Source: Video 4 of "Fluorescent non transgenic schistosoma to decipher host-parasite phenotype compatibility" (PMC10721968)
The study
The authors test vital fluorescent dyes as trackers for the parasite Schistosoma mansoni, from its free-swimming larva (miracidium) to the stages inside the snail Biomphalaria glabrata.

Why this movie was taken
It belongs to the tests of dye labelling on live, non-transgenic miracidia before they meet a snail. Blue is the CMAC CellTracker channel (about 353/466 nm). Single panel, fluorescence stereo-microscope. If this is Video 4, the container is a 1.5 ml tube. Dye concentration, frame interval and duration are not stated for it; a white scale bar is drawn without a printed length.

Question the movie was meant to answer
What do live miracidia look like in the CMAC channel, and how do they behave?

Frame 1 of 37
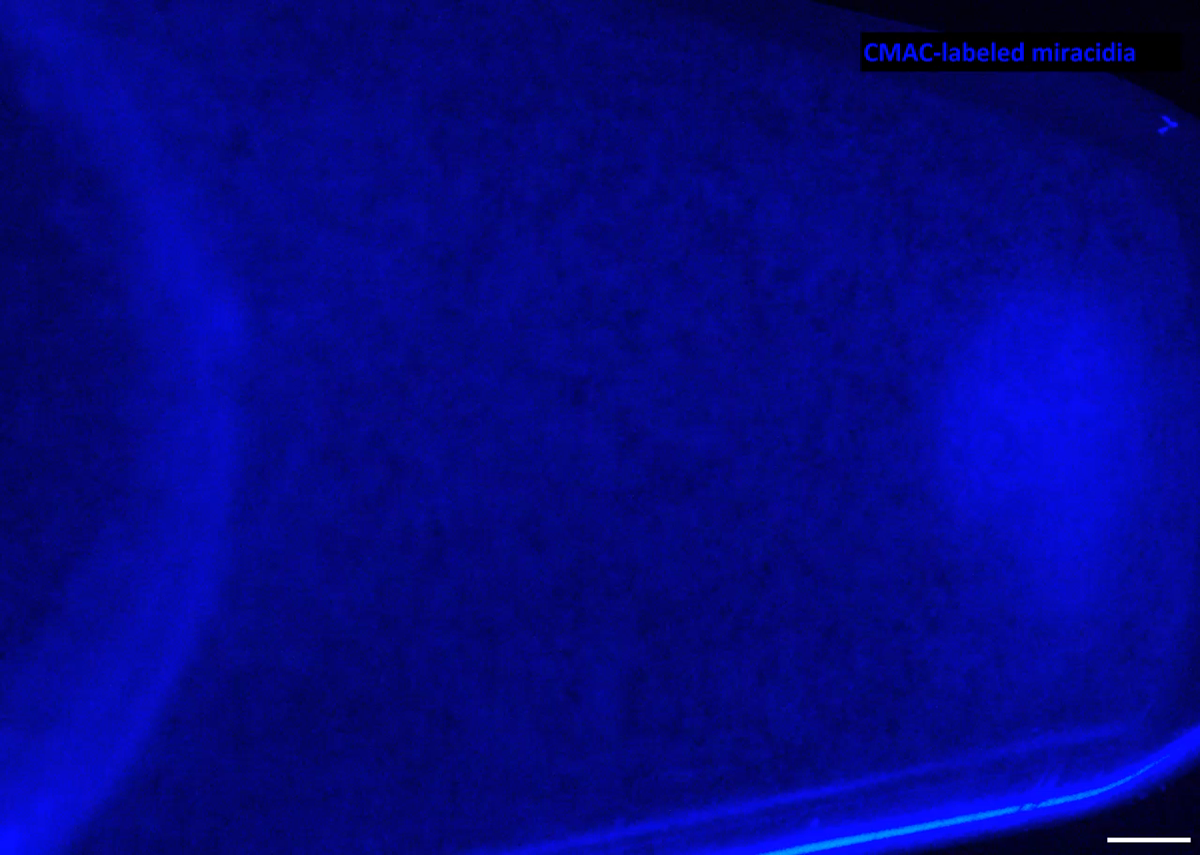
The miracidium of *Schistosoma mansoni* is a free-swimming, non-feeding larva roughly 150 µm long. Beating cilia on its epidermal plates drive it through water at about 2.2–2.4 mm per second when freshly hatched (PMC3040701), powered by internal energy stores, and it dies if it has not entered a snail within about 12 hours (PMC11349301). Beneath the plates lie muscle, a neural mass, penetration glands and the stem (germinal) cells that seed the next stage. CMAC is a small coumarin that crosses membranes; inside cells its chloromethyl group reacts with thiols, mainly glutathione, giving a product that leaks out poorly. Living larvae should therefore accumulate signal without a transgene, and the test is whether they do so and still swim.

At this moment the miracidia are probably a dense crowd in the closed end of the staining tube. The liquid between the walls glows and is coarsely mottled, as overlapping, out-of-focus larvae would make it, with free CMAC, scatter and plastic fluorescence probably adding haze. No single larva has an outline. The broad glow near the closed end is not evidence of a cluster, because the authors' matching tube with another dye, CMFDA, glows in the same place. The small bright V lies over the dim plastic wall, outside the edge of the liquid, so it is more likely a mark or fibre on the tube than larvae.

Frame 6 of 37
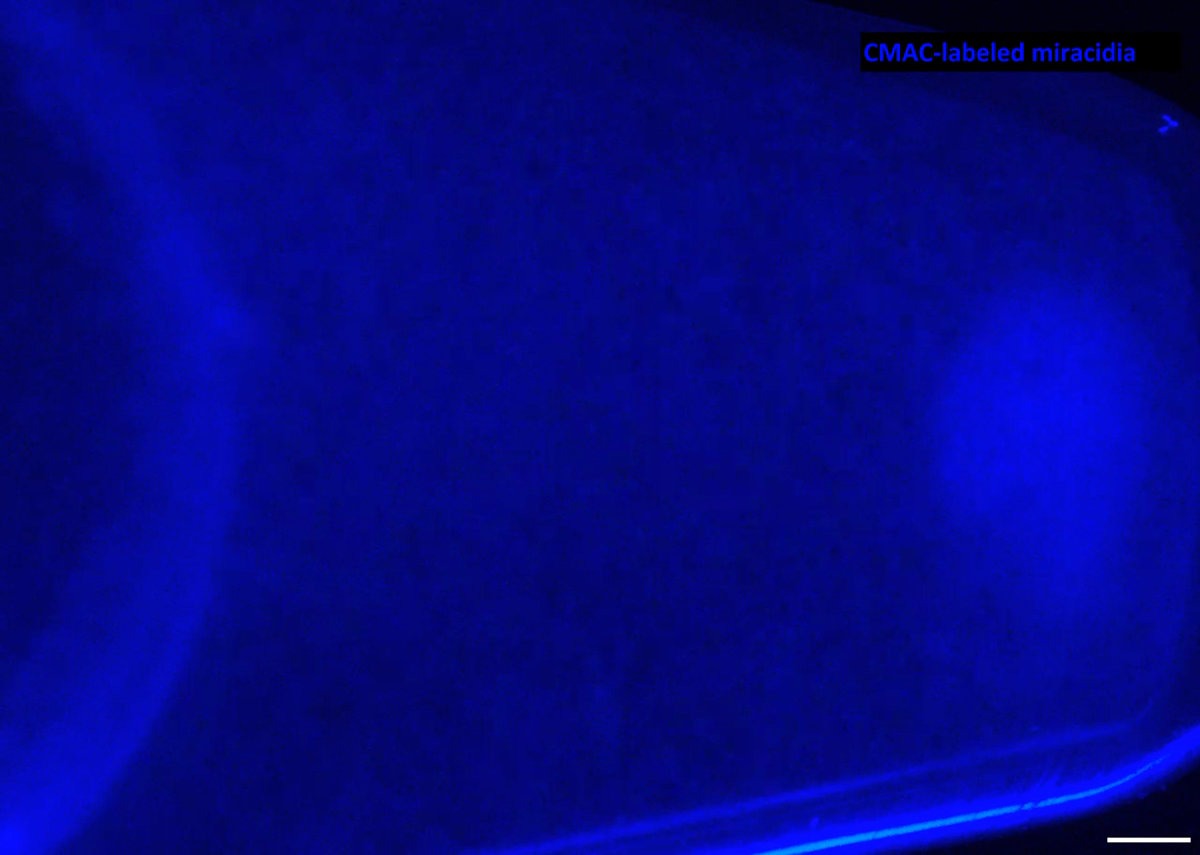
The miracidia cannot be followed one by one, but the liquid that should hold them is restless. Its coarse mottling rearranges from frame to frame about four times as strongly as the dim plastic wall beside it. Part of that excess may come from uneven video compression, since fine grain also differs, about twofold. The remainder fits many labelled larvae passing over and under one another. Suspended debris stirred by currents could also do this, and with the frame interval unknown no speed can be given.

The V on the plastic wall keeps its two arms, short stem and place, with no flexing that would suggest muscle. At the inner edge of the curved bright rim, a diffuse patch bulges a little further into the liquid by the end of the interval. It may be larvae out of focus at the liquid's surface, but it has no body outline, so a shifting reflection is equally possible. The broad glow near the closed end keeps its place, which suits scattered light or settled material.

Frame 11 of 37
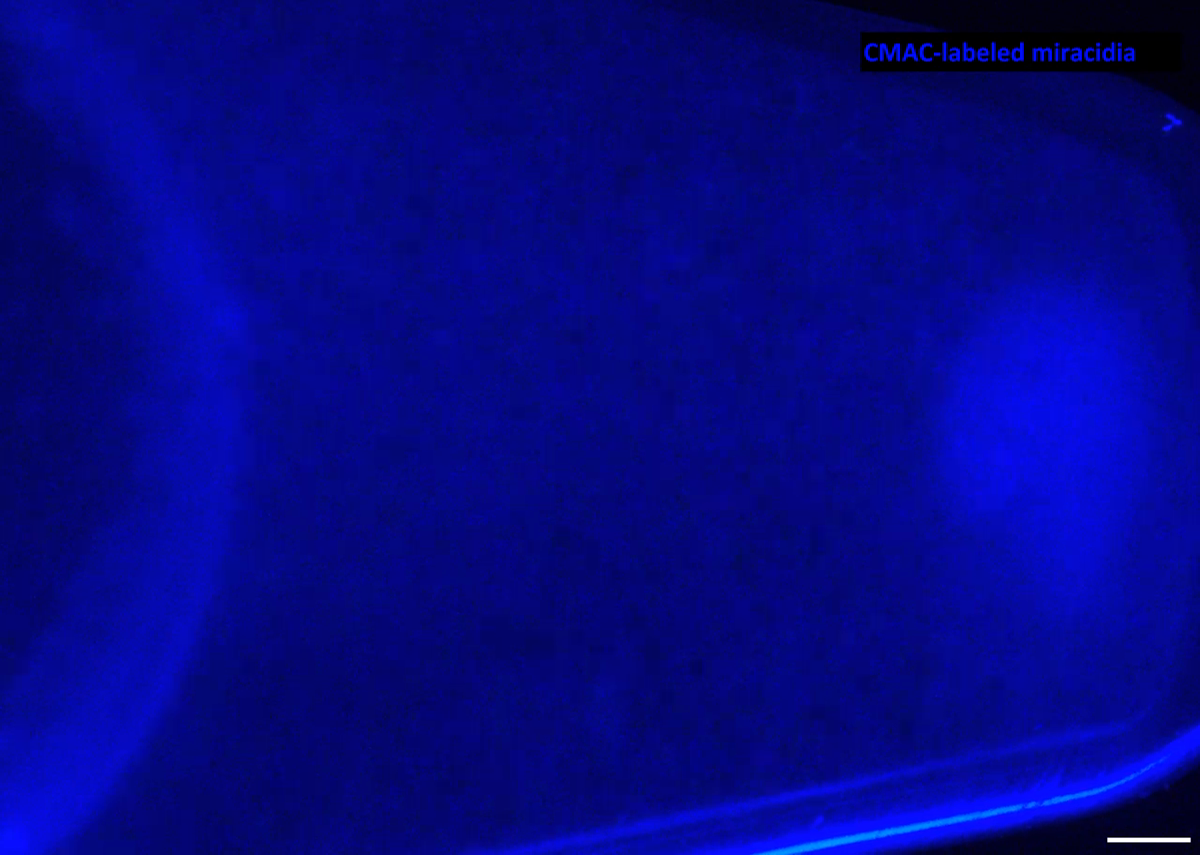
The miracidia still give no single trackable path, yet the liquid keeps reshuffling its coarse mottling much more than the plastic wall does. This interval is the most heavily smoothed by compression, so it is weak evidence for swimming larvae taken alone, though it continues the same pattern.

The V-shaped signal creeps by a fraction of its own length, but the outer wall creeps with it and the gap between them stays the same. The curved rim shifts the same way. The tube or the view is therefore drifting, and the V rides on the plastic; it needs neither cilia nor muscle. A mark or fibre on the tube fits best, and a pointer drawn on the image, like the fixed label, would not move with the wall.

The diffuse bulge on the curved rim is now less prominent, so the earlier hint that larvae were edging off it is not sustained; a fluctuating reflection or an out-of-focus larva drifting in depth could each do this.

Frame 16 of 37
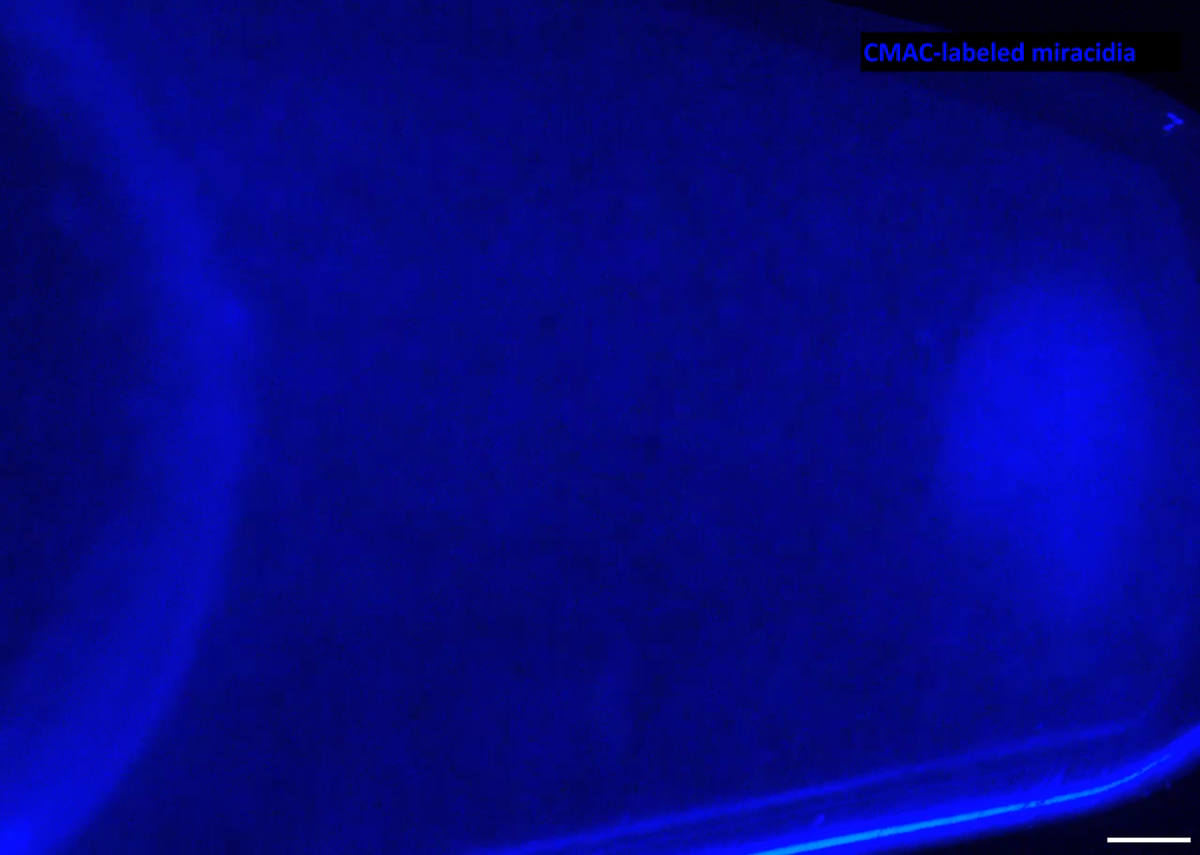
One candidate miracidium can now be picked out: a compact, blurred bright spot a short way in from the curved rim recurs through the interval almost in place, is clearest near its middle, then fades into the background. A larva turning on the spot or moving in depth would brighten and dim this way, and so would a suspended particle; compression can also hold a spot in place for a few frames. It shows no body outline, so CMAC uptake cannot be read from it.

Around it the liquid keeps rearranging its coarse mottling more than twice as strongly as the plastic wall, which fits a crowd of larvae too deep in overlap to separate. The V on the wall barely moves and keeps its distance from the tube's outer edge, as something fixed to the plastic would. The glow near the closed end stays in place apart from slight drift.

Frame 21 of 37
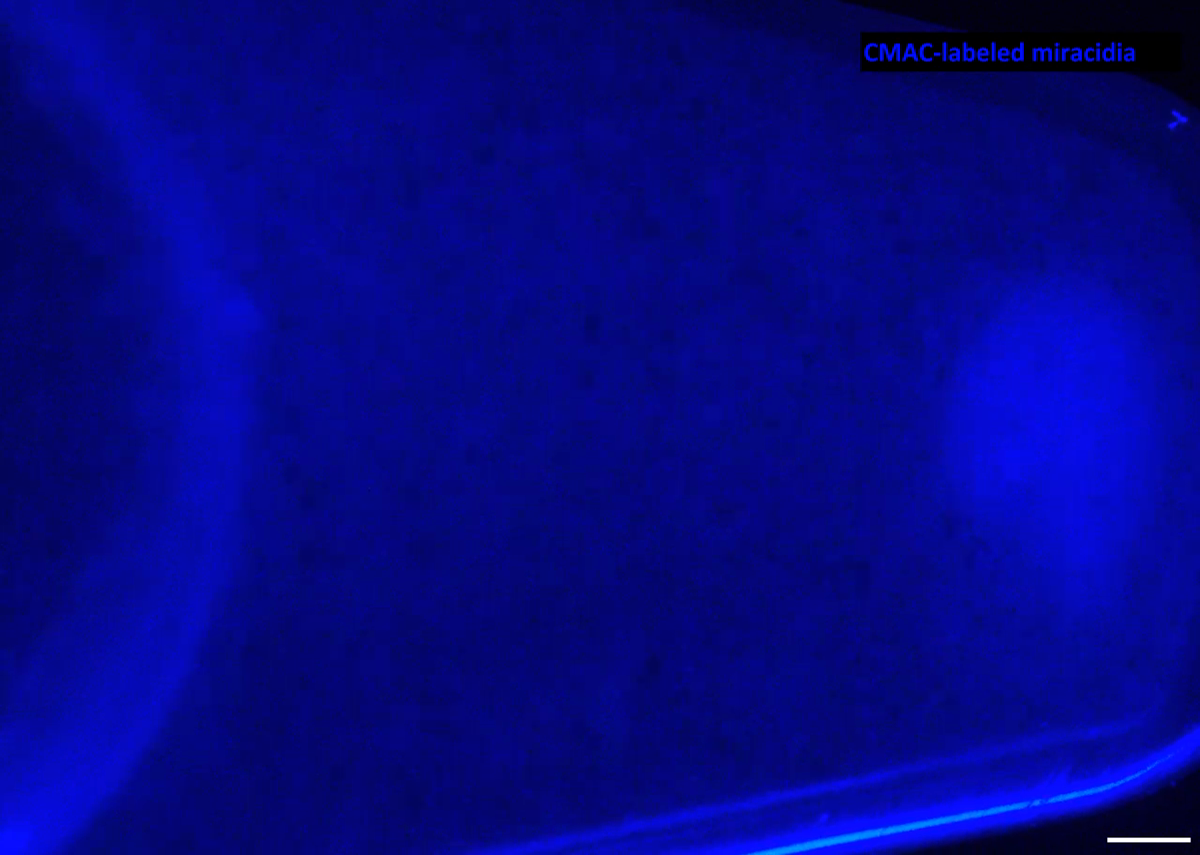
The miracidia probably account for the continuing turnover in the liquid: its coarse mottling changes about twice as strongly as the plastic wall, while the fine grain of the two is now nearly equal. Simple camera noise would not favour the larger patches inside the liquid. Many overlapping larvae swimming at different depths would, although currents carrying debris remain possible and no single path can be traced.

The V-shaped signal creeps toward the closed end while keeping its distance from the tube's outer edge, and the label and scale bar stay fixed. This is drift of the tube or the view carrying a mark on the plastic, not swimming.

The patch on the curved rim becomes more compact and pointed, mainly in the last two frames, and projects a little further into the liquid. A CMAC-filled larva at the liquid's surface could look like this, but no body has separated.

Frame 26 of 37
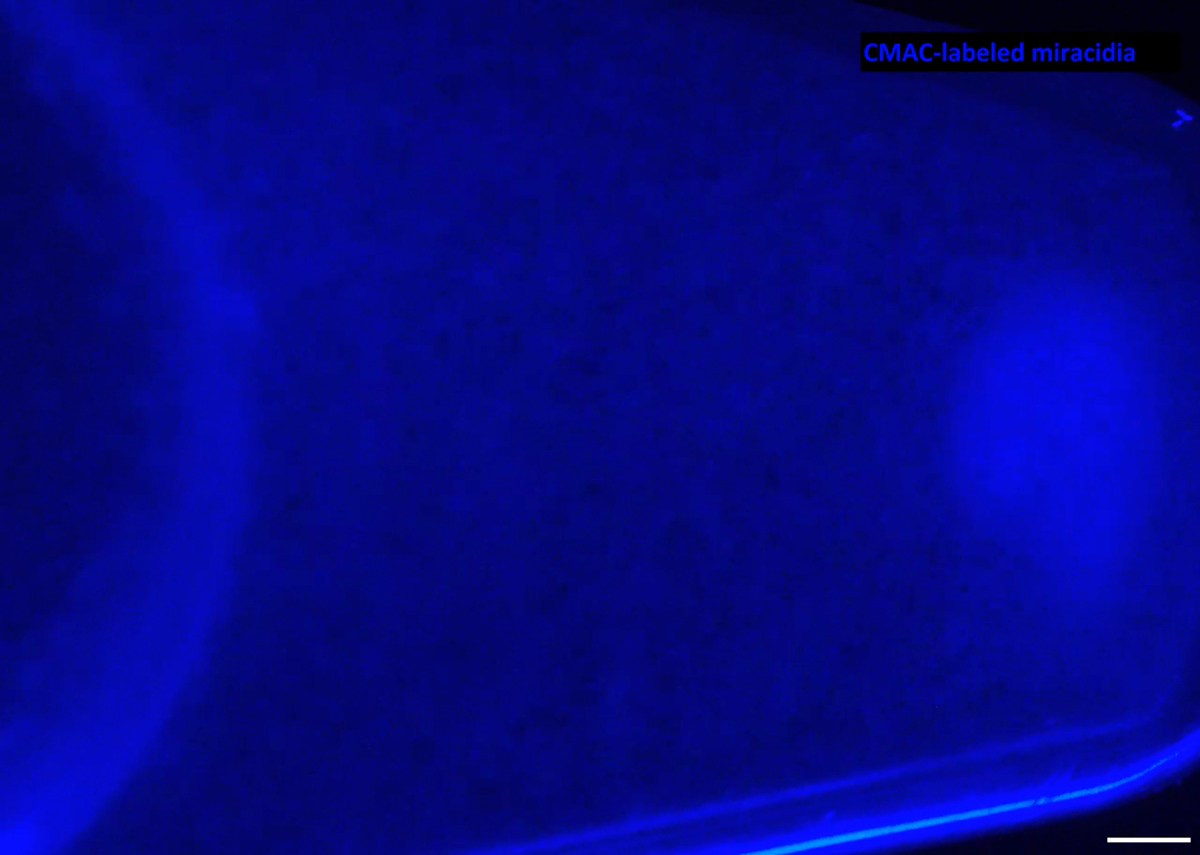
The miracidia still do not form single tracks, but the mottling in the open liquid changes about two and a half times as strongly as the plastic wall, with the fine grain the same in both. That is the contrast expected if the liquid holds many moving bodies: each is blurred and overlapped, so the crowd shows as shifting patches rather than swimmers. It is not proof of ciliary swimming, because stirred debris would also shift, but it argues against larvae that are all settled and motionless.

The patch on the curved rim stays attached and ends blunter, without releasing a body. This weakens the idea that a larva was leaving the rim and favours an irregularity of the liquid's edge, although a stationary, blurred larva remains possible. The V-shaped signal again creeps with the tube's outer wall at a constant distance from it, as a mark on the plastic would.

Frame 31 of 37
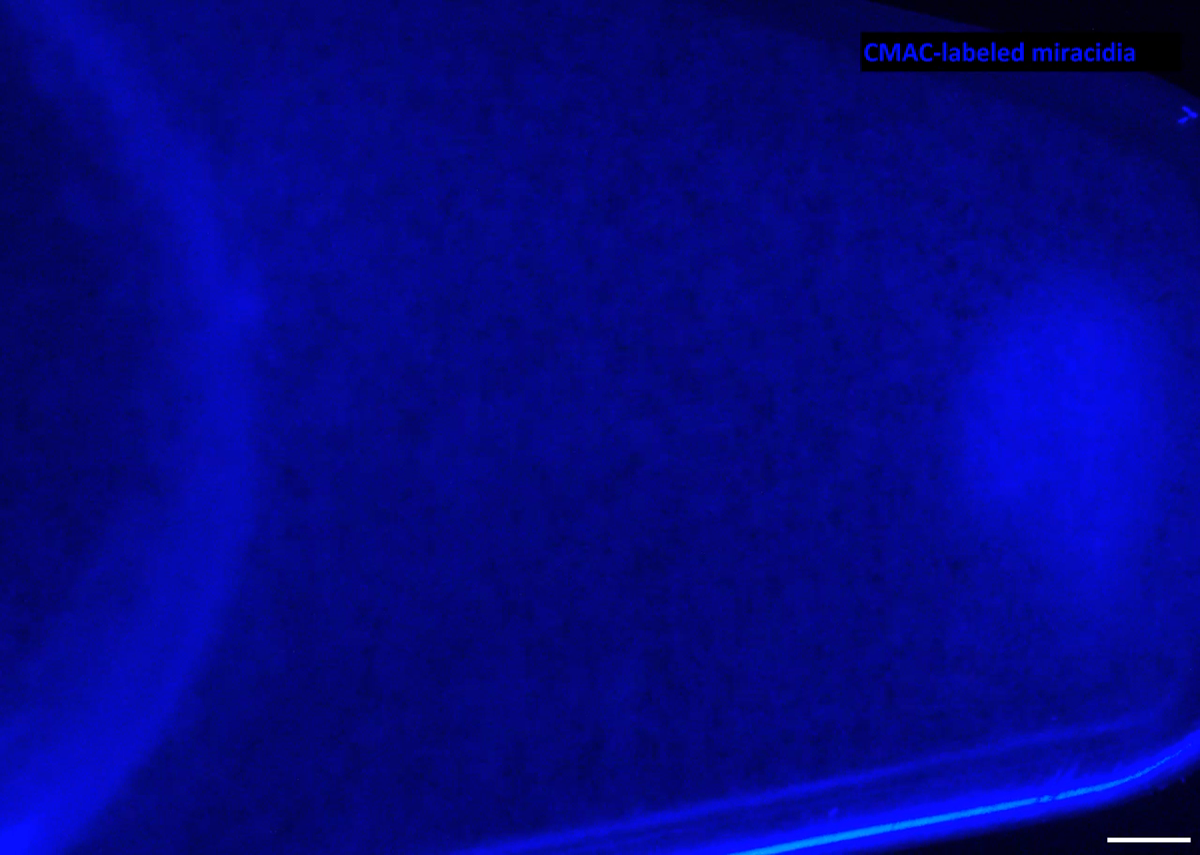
The miracidia probably keep moving as an unresolved crowd. The liquid's coarse mottling again turns over more than twice as strongly as the plastic wall, at nearly equal fine grain, so something in the water is changing place even though no one body can be followed.

The larger, steady shift is not biological: the V-shaped signal, the broad glow and the curved rim creep together in the same direction while the label stays fixed. The V keeps its arms, its orientation and, within about a tenth of its length, its distance from the outer wall, so it belongs to the drifting tube.

The patch on the rim sharpens slightly and softens again without detaching, so it gives no evidence of a CMAC-filled larva departing. The liquid's haze, probably partly unreacted dye, stays about as bright, and how much CMAC each larva has retained remains hidden.

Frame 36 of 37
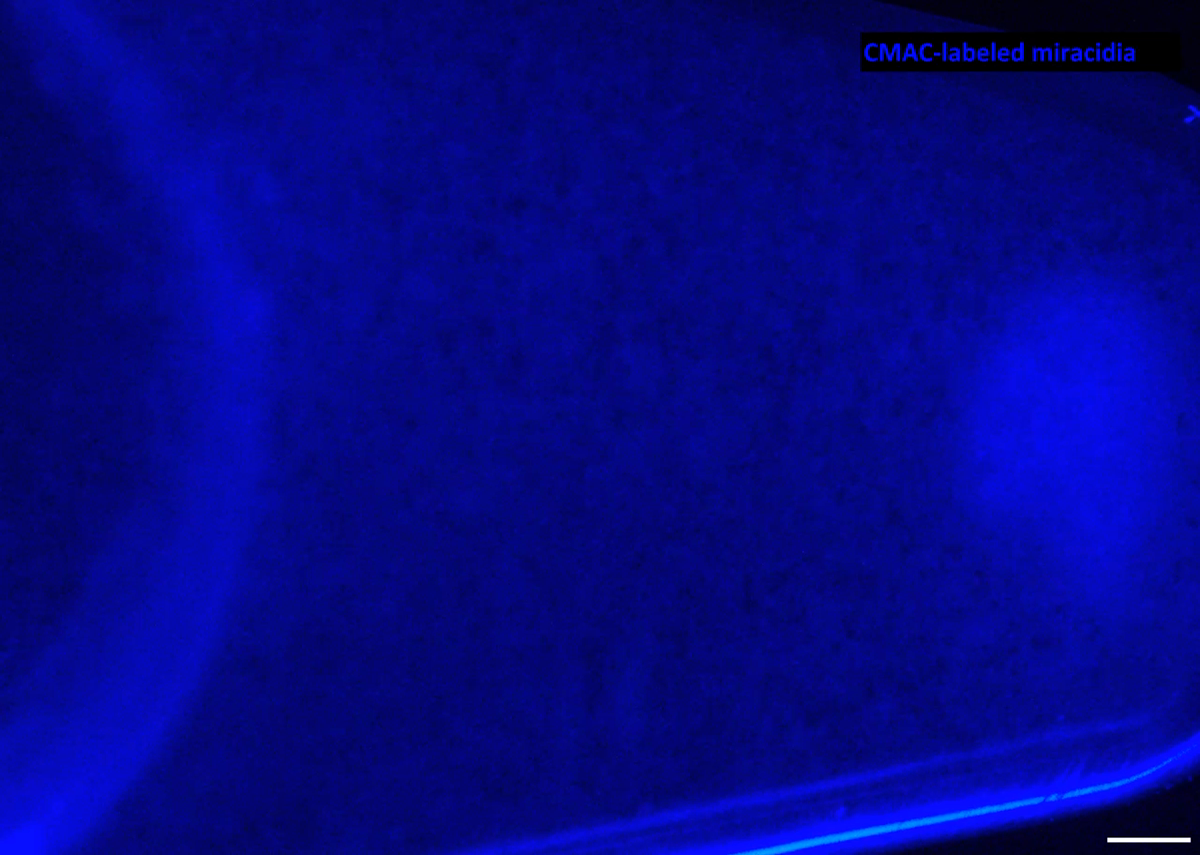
The miracidia remain unseparated, but the liquid stays restless, with coarse mottling changing more than twice as strongly as the plastic wall. Within it a short, bent bright streak stands out in the open liquid around frames 33 and 34 and is lost by the next frame. It could be a labelled larva crossing the focal plane, or a chance overlap of several; its visit is too brief to tell swimming from drifting.

The V-shaped signal keeps its two arms and orientation while its stem slips out of view. The adjacent wall, the curved rim and the broad glow creep the same way, so the tube's drift carries it off. A faint upright streak near the lower wall recurs almost in place, which suits a scratch, a reflection or blurred material better than a cruising larva.

The system has thus stayed in one state: a glowing, constantly rearranging suspension, probably larvae bathed in CMAC. Retention inside cells would show best after rinsing, when free dye is removed.

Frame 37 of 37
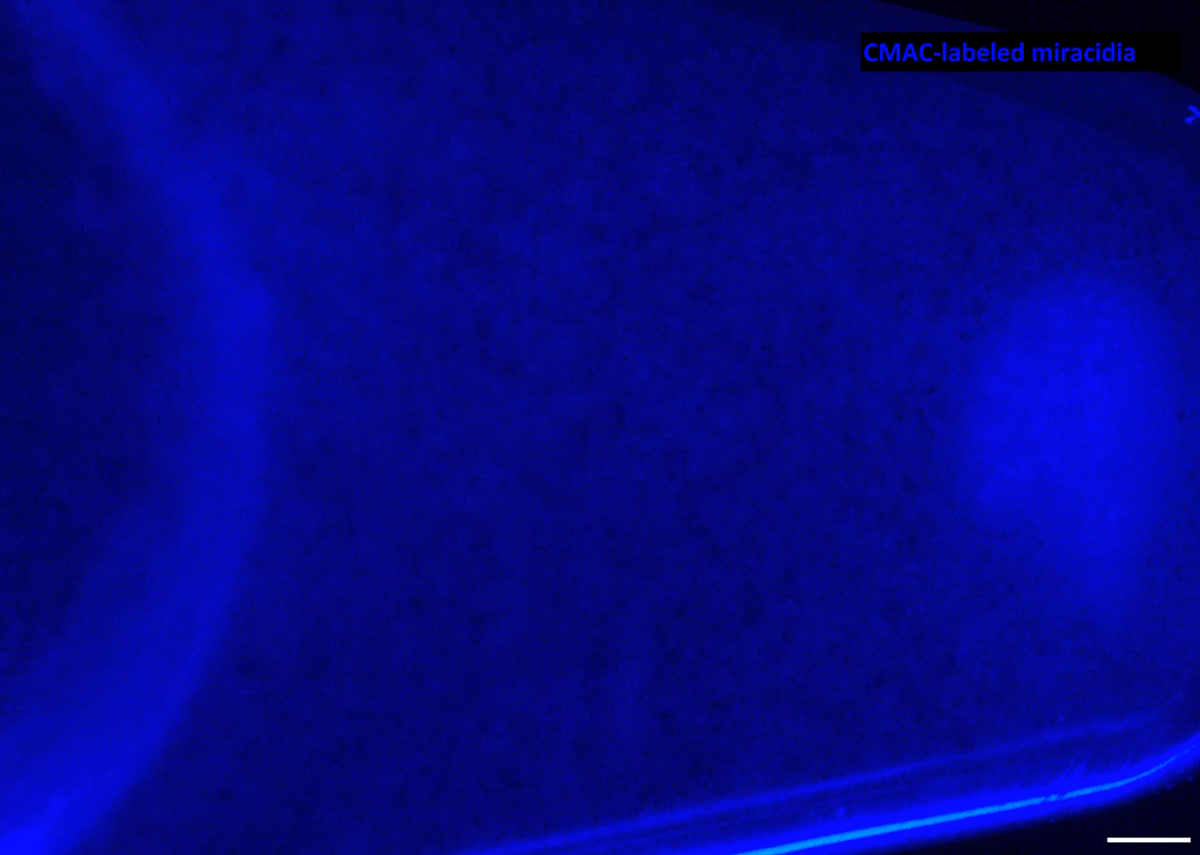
The miracidia end the movie as they began it, as an unresolved crowd. Even in this last single-frame step the liquid's coarse mottling changes more than twice as strongly as the plastic wall, at nearly equal fine grain, so its reshuffling is more than camera noise and probably includes larvae changing place. No larva-sized body can be matched from one frame to the other. The V-shaped signal, the rim and the broad glow hold their places to within the flicker.

If this is the staining tube, the likeliest reason single larvae do not stand out is crowding and depth: bodies overlap through the thickness of the tube, under haze from unreacted CMAC and scatter from the plastic. The authors' other recording printed as CMAC-labelled miracidia, on a dark field, shows bright, separate larvae that change place from frame to frame, so labelled larvae can be seen and can move once that background is absent.

